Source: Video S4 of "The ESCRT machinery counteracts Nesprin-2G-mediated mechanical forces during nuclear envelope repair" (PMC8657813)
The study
The authors film human HT1080 cells whose nuclear envelope ruptures transiently during interphase, and test what BROX, a Bro1-domain protein known to bind ESCRT-III, does there.

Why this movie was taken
To compare wild-type BROX with point mutants in exposed surface residues. Endogenous BROX is targeted by siRNA and replaced with siRNA-resistant GFP-tagged BROX. Clips appear to play one after another, each introduced by a title card: wild type first, H204A last; an L350A clip probably lies between (unsure). mCherry-NLS (red) is a nuclear-import reporter: leakage into the cytoplasm indicates rupture, return to the nucleus indicates resealing. GFP-BROX is green; blue is presumably Hoechst-stained DNA. By the methods, spinning-disk confocal, 60x objective, one image every 5 min; cells on glass were pre-treated with reversine to make ruptures more frequent. Scale and clip start times are not known.

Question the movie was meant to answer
Where is each BROX version before, during and after a rupture, and how does the nuclear mCherry signal change over time?

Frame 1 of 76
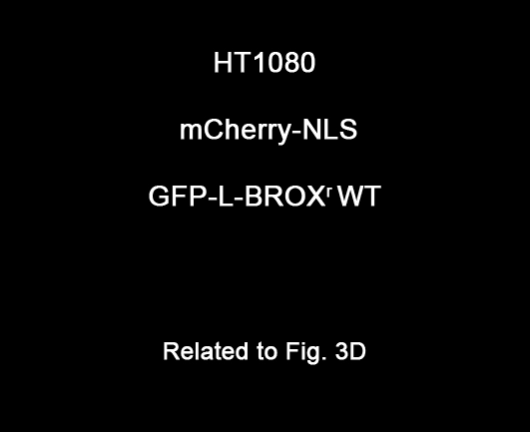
The nucleus of an HT1080 fibrosarcoma cell depends on a sealed double membrane, backed by lamins, to stay chemically distinct from the cytoplasm. Pores continually import mCherry-NLS, so an intact nucleus concentrates it. If the envelope tears, the reporter should spill out within one 5 min interval; once the hole is closed, import should gradually refill the nucleus. In flat, adherent cells, actin pressing on the nucleus promotes such tears, and reversine, an MPS1 inhibitor that causes chromosome missegregation, probably adds to them by producing misshapen nuclei.

In other work, BAF coats the exposed chromatin and brings in LEM-domain proteins and membrane, and CHMP7 with LEM2 assembles ESCRT-III at the hole. BROX binds ESCRT-III through its Bro1 domain, so it could be recruited there. The experiment asks whether it is, which surface residues this needs, and whether nuclear mCherry recovers differently when they are mutated.

No cell is visible yet, so the state of the envelope is unknown. The title card establishes only that the first cells carry mCherry-NLS and siRNA-resistant ("r") wild-type GFP-BROX, with "L" probably a linker. They set the baseline: if recruitment follows ESCRT-III, GFP should be diffuse before rupture and gather as a focus at the tear.

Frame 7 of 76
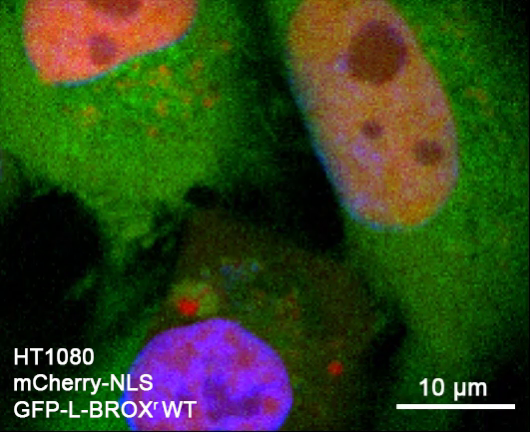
The envelopes of the two upper HT1080 nuclei look sealed. Import keeps mCherry-NLS inside them, sparing the nucleoli, and their cytoplasm shows no diffuse mCherry. Wild-type GFP-BROX is spread through the cytoplasm with no focus at any nuclear rim, as expected if it is a soluble protein waiting for ESCRT-III to assemble. These nuclei also carry some GFP signal, either a nuclear pool or cytoplasm above and below a flattened nucleus.

The lower cell expresses much less GFP-BROX, and its cytoplasm has a faint mCherry haze. That could be slight leakage, an earlier rupture still recovering, or incomplete import, and one frame cannot separate these. The compact mCherry spots beside its nucleus contain no obvious DNA, so they are probably not micronuclei. They may be lysosomes, where mCherry resists acid and degradation better than GFP does.

This is therefore a likely pre-rupture baseline for the upper cells, though the clip's start time is unknown.

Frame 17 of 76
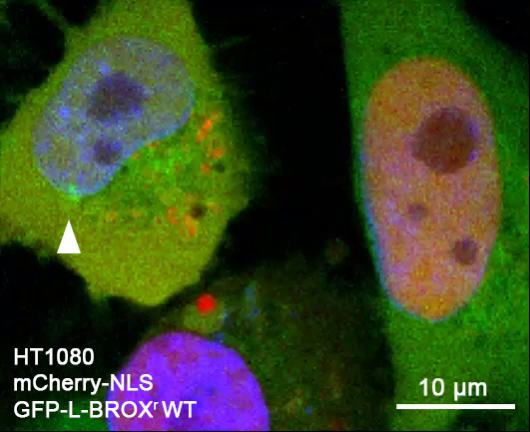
The upper-left nucleus has ruptured. It kept its mCherry-NLS through most of this interval, about five times richer than its cytoplasm, then lost nearly all that excess between neighbouring time points while the cytoplasm filled. The adjacent nucleus kept its reporter, so bleaching cannot explain the loss. Such a fast exchange fits free diffusion of a small protein through a hole, outrunning import through the pores.

Wild-type GFP-BROX appeared at the marked nuclear tip in the same time point as the leak, as two bright foci flanking it. One time point later, now, they are a single, weaker focus, while most BROX stays diffuse. Before rupture, that tip was pointed and rich in mCherry but poor in DNA, with no focus. It was probably a weak, lamina-poor bulge from which chromatin was partly excluded, and it has since blunted, as if pressure had been released.

The foci therefore probably mark the edges of the hole. Their appearance with the leak fits rapid recruitment by ESCRT-III, which is not labelled here. Nuclear mCherry is still almost level with the cytoplasm, so BROX arrives before any clear resealing and is already declining.

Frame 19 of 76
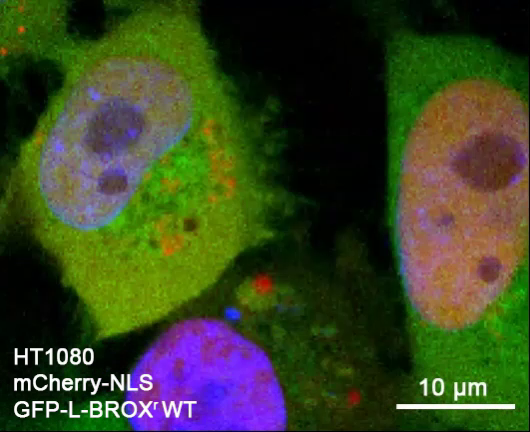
The torn envelope is probably closing: the nucleus is beginning to regain mCherry-NLS, and wild-type GFP-BROX has left the tip. The focus was already much fainter one time point after frame 17 and cannot be distinguished now, so its bright phase lasted about 5-10 min, assuming each frame is one 5 min time point. A focus drifting out of the confocal plane could look similar, but the slight reporter gain argues for a real release.

Refilling is far slower than the leak. The nucleus is only modestly richer in mCherry, while the cytoplasm still holds plenty, as expected if pores must import the spilled protein piece by piece. Net gain means import now outpaces leakage, so the hole is at least much smaller, though not proven sealed.

In other work, VPS4 disassembles ESCRT-III during membrane closure. BROX probably loses its binding site as that happens, acting early and briefly. The tip remains rounded, with no new bulge.

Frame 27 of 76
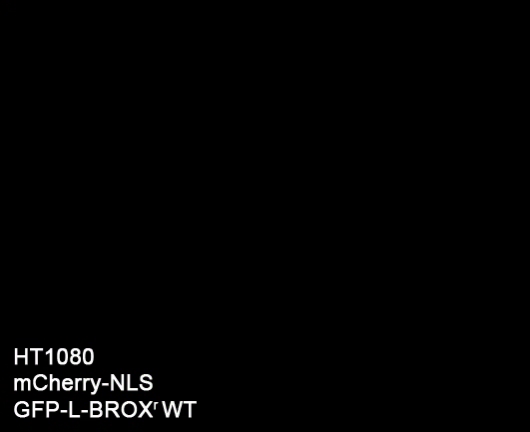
The repaired nucleus has rebuilt its chemical separation from the cytoplasm. Through frame 26 it steadily regained mCherry-NLS while its cytoplasm lost it, so pores were probably re-importing the spilled protein; new synthesis alone would not drain the cytoplasm. Refilling took at least 35 min at one frame per time point, against 5 min or less for the leak. Part of that delay may be rebuilding the Ran gradient, which rupture would disturb.

A contrast this strong needs a functional barrier, so resealing is now much better supported, though some cytoplasmic mCherry remains. Wild-type GFP-BROX stays diffuse with no focus returning at the old tip, so sustained BROX enrichment is not needed during refilling. The nucleus becomes more indented on one side without leaking again, perhaps from cytoskeletal force. The neighbouring cell moves away with its reporter still nuclear.

No cells are visible now. The label still reads wild type, so this could be the clip's end or a second wild-type example.

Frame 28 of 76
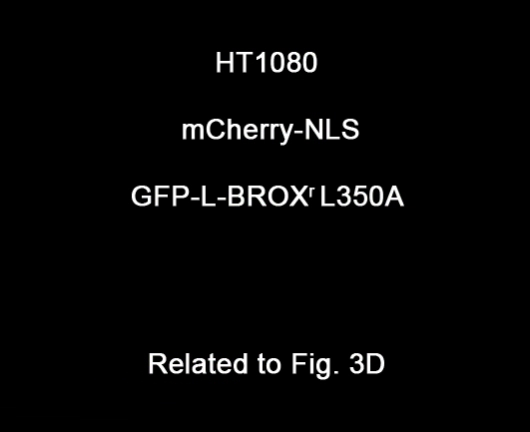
The experiment now moves to cells carrying GFP-BROX L350A in place of wild type. No cell is visible, so nothing is yet known about the state of their envelopes. The previous blank frame was therefore the end of the wild-type clip, not a second wild-type example.

Swapping leucine 350 for alanine trims a bulky hydrophobic side chain from BROX's surface. In related Bro1 domains, such as ALIX's, a hydrophobic groove grips the C-terminal helix of CHMP4, an ESCRT-III subunit. L350A probably weakens that kind of contact, though the card does not say so.

If so, the mutant should stay diffuse when mCherry-NLS spills out, with no focus at the tear. A focus would instead suggest that recruitment does not depend on this residue. Nuclear mCherry is a separate readout: ESCRT-III may still assemble without BROX, so lost recruitment need not abolish resealing. Slower refilling or repeated leaks would suggest that BROX at the hole supports repair.

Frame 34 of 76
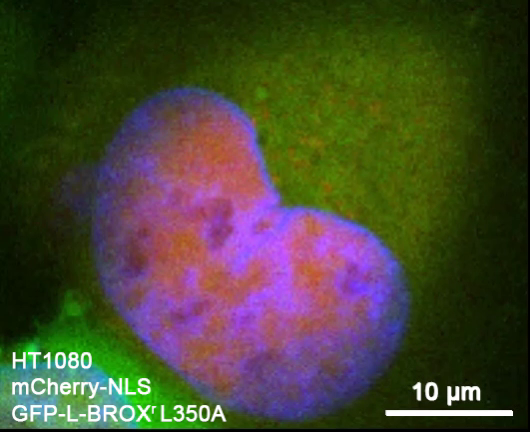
The L350A cell's nucleus still holds mCherry-NLS above cytoplasmic levels, so its import barrier is probably working, though perhaps not fully. Nucleoli exclude the reporter, but the cytoplasm has a diffuse mCherry haze as well as small spots. The haze could be a slight leak, recovery from an earlier rupture or incomplete import. The spots may be lysosomal, as suggested for the wild-type clip.

L350A is diffuse in the cytoplasm, with no focus on the nuclear rim, but wild-type BROX looked the same before rupture, so the mutant has not yet been tested. The faint GFP spot near the upper lobe lies off the envelope.

The nucleus is nearly 30 µm long and deeply notched, possibly polyploid after reversine-induced missegregation. Opposite the notch, a faint, hazy bulge containing some DNA signal projects from the nucleus. It may be a herniation through weak lamina, and so a candidate rupture site, or an out-of-focus lobe or micronucleus.

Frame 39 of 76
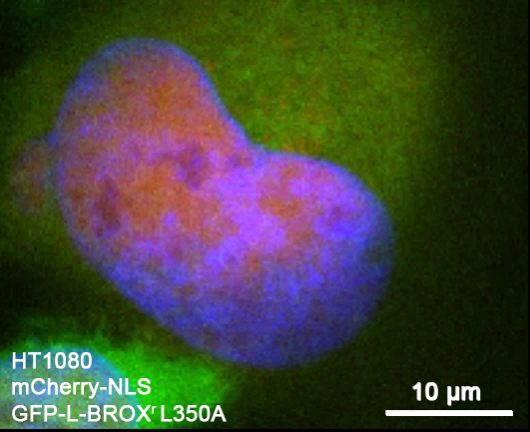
The L350A nucleus has not visibly ruptured, but it now carries a clear bulge opposite the notch, filled with mCherry-NLS and holding some chromatin. Its DNA signal, textured and about half that of the adjacent nucleus, has barely changed, while its reporter has nearly doubled. It could be a herniation through weak lamina that has admitted some chromatin, or a small chromatin-containing lobe; it is less DNA-poor than the wild-type tip was before it tore. The bulge may have swelled or simply come into focus, since it sharpened gradually over about 25 min.

The far lobe progressively loses mCherry, but this is probably not a leak: a small soluble protein should equalise across a nucleus within seconds to minutes, the rest of the nucleus stays nearly constant, and the cytoplasmic haze shows no matching jump. The lobe may be tilting out of the focal plane, although its DNA signal dims much less than the reporter, so focus may not be the whole explanation.

L350A remains diffuse, with no lasting focus at the bulge, so its recruitment is still untested. The notch has opened and become shallower, perhaps as cytoskeletal force on that side eased.

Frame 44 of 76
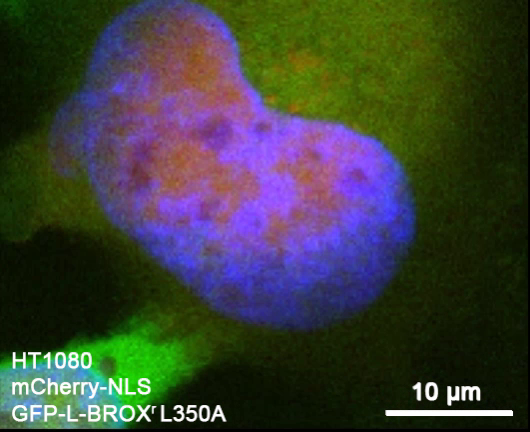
The L350A nucleus has now ruptured and largely recovered, and may be leaking slightly again. It lost more than a quarter of its mCherry-NLS signal within one interval, just after frame 39, while the cytoplasm became richer in reporter. The marked bulge dimmed too, making this weak site the likely tear. Refilling started by the next time point, and within about 15 min both nucleus and cytoplasm were close to their pre-leak levels. Net import implies that the hole shrank or closed.

In the latest frame the reporter dips again across the whole nucleus while the cytoplasm rises a little, with no clear loss of sharpness. This is probably a second, much smaller leak, though a focus change is not excluded.

GFP-BROX L350A stayed diffuse throughout, with no focus at the bulge, unlike wild type. That supports leucine 350 being needed for stable recruitment, probably through ESCRT-III contact, although a briefer or out-of-plane focus could be missed.

Recovery without visible BROX suggests that membrane closure does not require its enrichment, and a renewed leak could mean that the site remains weak. The leak was shallower than the wild-type one, so recovery speeds are not directly comparable. The bulge persists and now shows more DNA signal, perhaps because chromatin is moving into it, whereas the wild-type tip blunted.

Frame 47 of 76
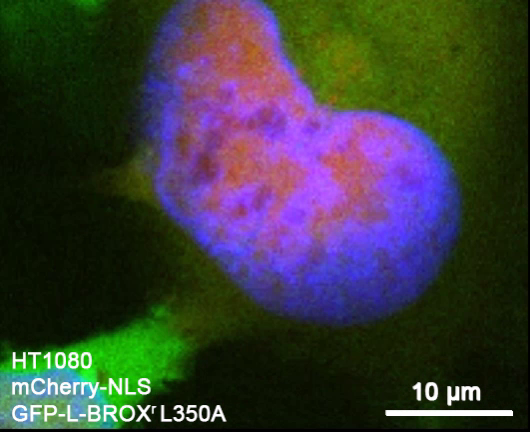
The L350A nucleus refills after its small dip. Over about 15 min its mCherry-NLS climbs step by step back to the level held before the first leak, while the cytoplasm falls back, as expected if import through the pores outpaces any remaining leak. The haze still in the cytoplasm was there before rupture, so it does not show that recovery is incomplete. This strengthens the case for a closed or nearly closed hole.

GFP-BROX L350A has still not formed a clear focus. A faint pale patch beside the bulge in the latest frame is no brighter than nearby cytoplasm and is probably not recruitment.

The bulge has shrunk from a distinct lobe to a hazy edge, so its persistence was temporary. It may have been drawn back or engulfed by chromatin, or have rotated out of focus. Meanwhile the nucleus moved about 4 µm away from a thinning cytoplasmic tail while the neighbouring cell stayed put, so the cell is probably migrating and pulling in its rear. The notch has sharpened again, so force on the nucleus continues without another visible leak.

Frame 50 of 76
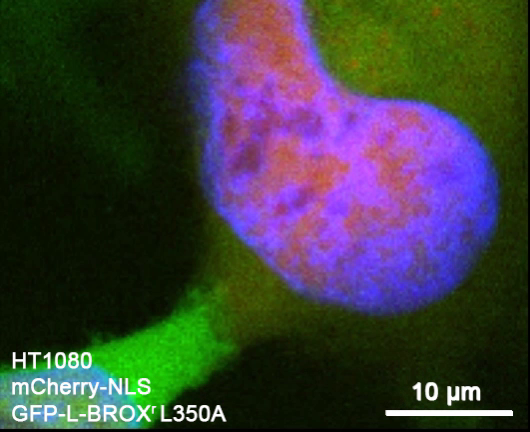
The L350A nucleus is still holding its restored mCherry-NLS pool, about 50 min after the first leak at one frame per time point, and no further leak is visible. Its contrast against the cytoplasm is now at least as strong as before rupture, so the import barrier has functionally recovered. The clearest rise is in the dimmer, rounded lobe. A soluble protein should mix between lobes quickly, and chromatin detail has sharpened in the nucleus, so part of this gain is probably that side tilting back into focus; the rest of the nucleus gains only slightly.

GFP-BROX L350A remains diffuse. The pale patch beside the old bulge faded as the cytoplasmic tail there withdrew, so it was probably cytoplasm, not recruited BROX.

The envelope has stayed closed enough to retain reporter while the notch opened into a broad curve. The nucleus shifted another 3-4 µm as the tail withdrew, consistent with migration, but the neighbour's tip moved similarly, so that cell may be following, or stage drift may contribute.

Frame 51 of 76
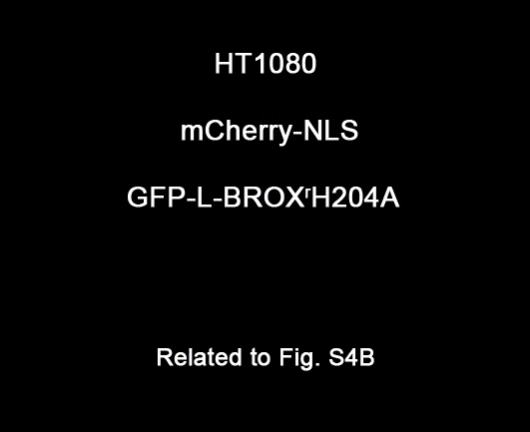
The experiment now moves to cells whose BROX carries H204A, with no cell yet in view. The L350A nucleus thus left the record with its reporter restored to about the pre-leak level: it leaked once clearly and perhaps once more slightly, without a visible BROX focus.

Replacing histidine 204 with alanine removes a ring that can hydrogen-bond or carry charge, while other BROX contacts could survive. In other work, BROX's Bro1 domain binds the tail of CHMP5, another ESCRT-III-family subunit, as well as CHMP4 [PMC4751086], and H204 is reported to be essential for the CHMP5 contact. BROX also carries a farnesylation site at its C-terminus [PMC3230590]; the GFP precedes BROX in this fusion, so it probably leaves that end free.

If H204A also stays diffuse during a leak, CHMP5 binding is probably part of recruitment too, or the mutation destabilises the protein. If a focus forms, binding to another ESCRT-III subunit probably suffices, and any altered leak or recovery would need another explanation. With one cell shown per mutant so far, differences in mCherry-NLS recovery could also reflect hole size.

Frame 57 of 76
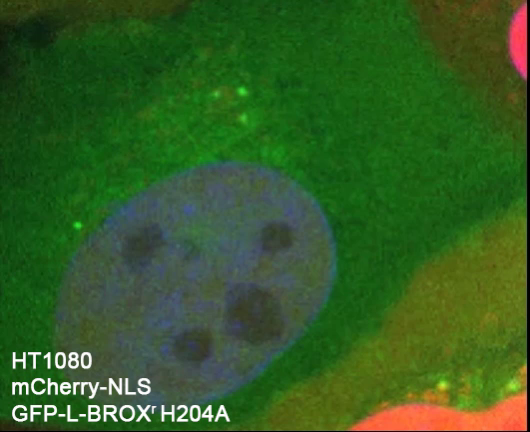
The H204A cell's nucleus holds clearly more mCherry-NLS than its cytoplasm, more than twofold, so its import barrier is working. The nucleus is dim mainly because the cell holds little reporter: neighbouring nuclei are far richer, while this cytoplasm shows almost no diffuse mCherry, only small perinuclear spots. That favours low expression over an earlier leak, which should have left reporter outside the nucleus.

GFP-BROX H204A is spread through the cytoplasm with no focus on the nuclear rim, as with the other two versions before rupture, so its recruitment is still untested. Several bright GFP puncta sit in the cytoplasm, one close to the nucleus but apparently off the envelope. They may be endosomes, where ESCRT-III also works, or lysosomes or aggregates, so they do not establish ESCRT-III binding.

The nucleus is smooth and oval, with DNA and reporter reduced in its nucleoli. It has no clear herniation, unlike the earlier nuclei, so no weak site stands out.

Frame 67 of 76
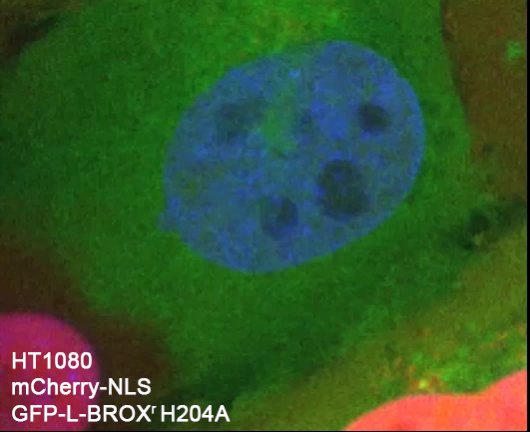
The H204A nucleus has ruptured and, after a delay, is slowly refilling. A small mCherry-rich, DNA-poor bulge appeared at its edge; within the next interval the nuclear reporter fell level with the cytoplasm, which brightened.

GFP-BROX H204A immediately formed foci around the bulge's rim, so it can still reach the tear, presumably through ESCRT-III. These nearly vanished by the next time point, but about 10 min after the leak new, weaker foci formed at the bulge's base and along the neighbouring envelope, then faded; only faint traces followed. Recruitment therefore shifted or recurred, as if the first hole spread or a nearby stretch of envelope opened. Chromatin has meanwhile entered the bulge, which has since shrunk.

The nucleus stayed level with the cytoplasm for about 10-15 min, then gained reporter at each step. About 35 min after the leak it is roughly 1.3 times richer than the cytoplasm and has regained about a quarter of what it lost, where the wild-type nucleus had regained about half. Net import implies that the hole shrank or closed. The lag coincides with the second set of foci, so later closure probably explains it, but hole size could too. Histidine 204 is thus not needed for recruitment or for refilling to begin.

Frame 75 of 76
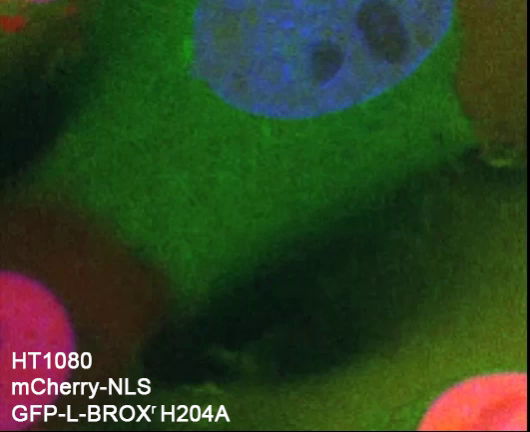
The H204A nucleus keeps rebuilding its mCherry-NLS pool. About 75 min after the leak, at one frame per time point, it is nearly twice as rich as its cytoplasm and has regained more than half of what it lost, while the cytoplasm has drained almost to its pre-leak level. Opposite changes in the two compartments fit re-import of the spilled protein through a closed, or nearly closed, envelope. The climb is slower than in wild type, where the nucleus had regained about two thirds within 50 min, but still incomplete recovery does not by itself mean a persistent hole.

GFP-BROX H204A forms a modest patch just outside the nuclear rim, near the remnant of the old bulge. It waxes, dims and brightens again over the last few time points, on a band of GFP-rich cytoplasm hugging that side. It could be renewed recruitment at a weak site, but perinuclear cytoplasm or a membrane compartment could look similar, and the nucleus does not leak while it is there.

The nucleus moves by more than half its length, partly out of view, while a gap widens between this cell and its neighbour. Since the neighbour's nucleus moves differently, cell movement contributes. The envelope therefore retains reporter despite this movement, so any cytoskeletal pull has not visibly reopened it.

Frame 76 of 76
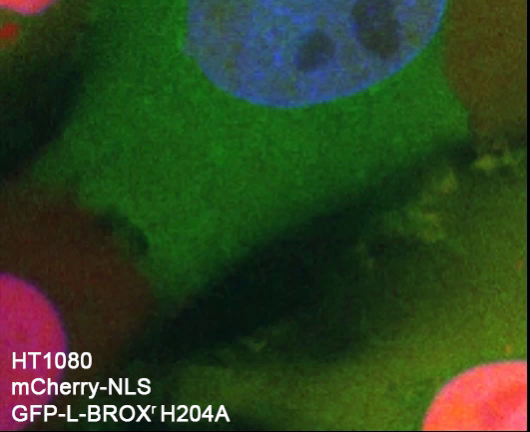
The H204A nucleus ends the record still gaining mCherry-NLS, about 80 min after its leak at one frame per time point. It is about twice as rich as its cytoplasm, which is back at its pre-leak level, and has regained roughly 60% of what it lost. Recovery is therefore clear but slow and unfinished, and no second leak is seen.

The GFP-BROX H204A patch beside the nuclear rim has shrunk and dimmed, with a faint trace left, so it gives little support for sustained renewed recruitment.

The main change is in the neighbouring cell, whose edge now carries patchy folds reaching into the gap. They contain both GFP and dilute mCherry, so they are probably actin-driven ruffles thick enough to enter the focal plane, rather than sites of BROX recruitment.

Across these single examples, wild type and H204A were recruited and their nuclei refilled, H204A more slowly; L350A was not visibly recruited, yet its nucleus refilled quickly after a shallower leak and may have leaked again slightly. Recruitment therefore separates the two mutants: leucine 350 seems to matter and histidine 204 does not. Refilling did not track the BROX focus, so whether BROX affects repair speed needs many matched leaks.

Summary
HT1080 nuclei concentrate mCherry-NLS by pore import, which requires a sealed envelope. A tear releases the reporter by diffusion; refilling requires import to outpace leakage. In other work, ESCRT-III assembles at the hole, and BROX binds the ESCRT-III subunit CHMP4. Times below assume one frame per 5 min; percentages are display intensities.

The wild-type nucleus lost nearly all its reporter excess within one interval (frame 16), and GFP-BROX gathered at the tip at once. The focus was gone by frame 19 as refilling proceeded, and about two thirds of the loss was regained by frame 26, 50 min after rupture.

The L350A nucleus leaked less deeply at frame 40, formed no visible focus, and was almost refilled by frame 43. A small opposite change in nucleus and cytoplasm at frame 44 is probably a second, minor leak; the pre-leak level was restored by frame 47 and held to frame 50.

The H204A nucleus leaked at frame 60. Foci ringed the bulge, nearly vanished, and reappeared more weakly at its base and the nearby envelope at frames 62-63. Refilling began about 15-20 min after the leak and reached about 60% of the loss by frame 76, 80 min after it.

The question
The movie answers much of it, for one cell per version. Before rupture, all three versions were diffuse and formed no rim focus (frames 7, 34, 57). During rupture, wild type gathered briefly at the tear (16-18) and H204A at the bulge rim and nearby envelope (60-64), whereas L350A stayed diffuse (40-44). Afterwards, all were mainly diffuse; a modest H204A patch waxed and waned outside the rim late in the clip (73-76). Nuclear mCherry recovered in all three: largely with wild type (17-26), fully with L350A after its shallower leak (41-47), and slowly and partly with H204A (64-76). Localization is fairly clear. Differences in recovery speed are weaker evidence: unequal leaks, different reporter levels, and possibly residual endogenous BROX.

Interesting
1. In all three nuclei, a reporter-rich tip or bulge preceded the leak. It was DNA-poor in wild type and H204A, but in L350A it already held about half the nuclear DNA signal. These are probably herniations through weak lamina, admitting different amounts of chromatin (moderate confidence). Labelling lamins A and B1 live, and measuring where tears start, would test this.

2. The mutants differ in recruitment: H204A reached the tear and L350A did not. BROX binds CHMP5 as well as CHMP4 [PMC4751086], and H204 is reported to be essential for the CHMP5 contact, so CHMP5 binding is probably dispensable for recruitment (moderate confidence). Refilling did not follow the focus: the nucleus without visible BROX recovered fastest, though from a smaller leak and perhaps with a second one. BROX may therefore protect a repaired site rather than close it (low confidence). Counting repeat leaks and recovery times across many leaks matched for depth would test this.

3. Refilling outlasted the focus. In wild type the focus was bright for 5-10 min while refilling continued for at least 35 min more; in H204A refilling began only as the second set of foci faded. Closure may be quick once it succeeds, with import or Ran-gradient recovery setting the later pace (moderate confidence). Faster imaging of CHMP4B, VPS4, a Ran sensor and a large inert tracer, to detect sealing independently of import, would separate these steps.

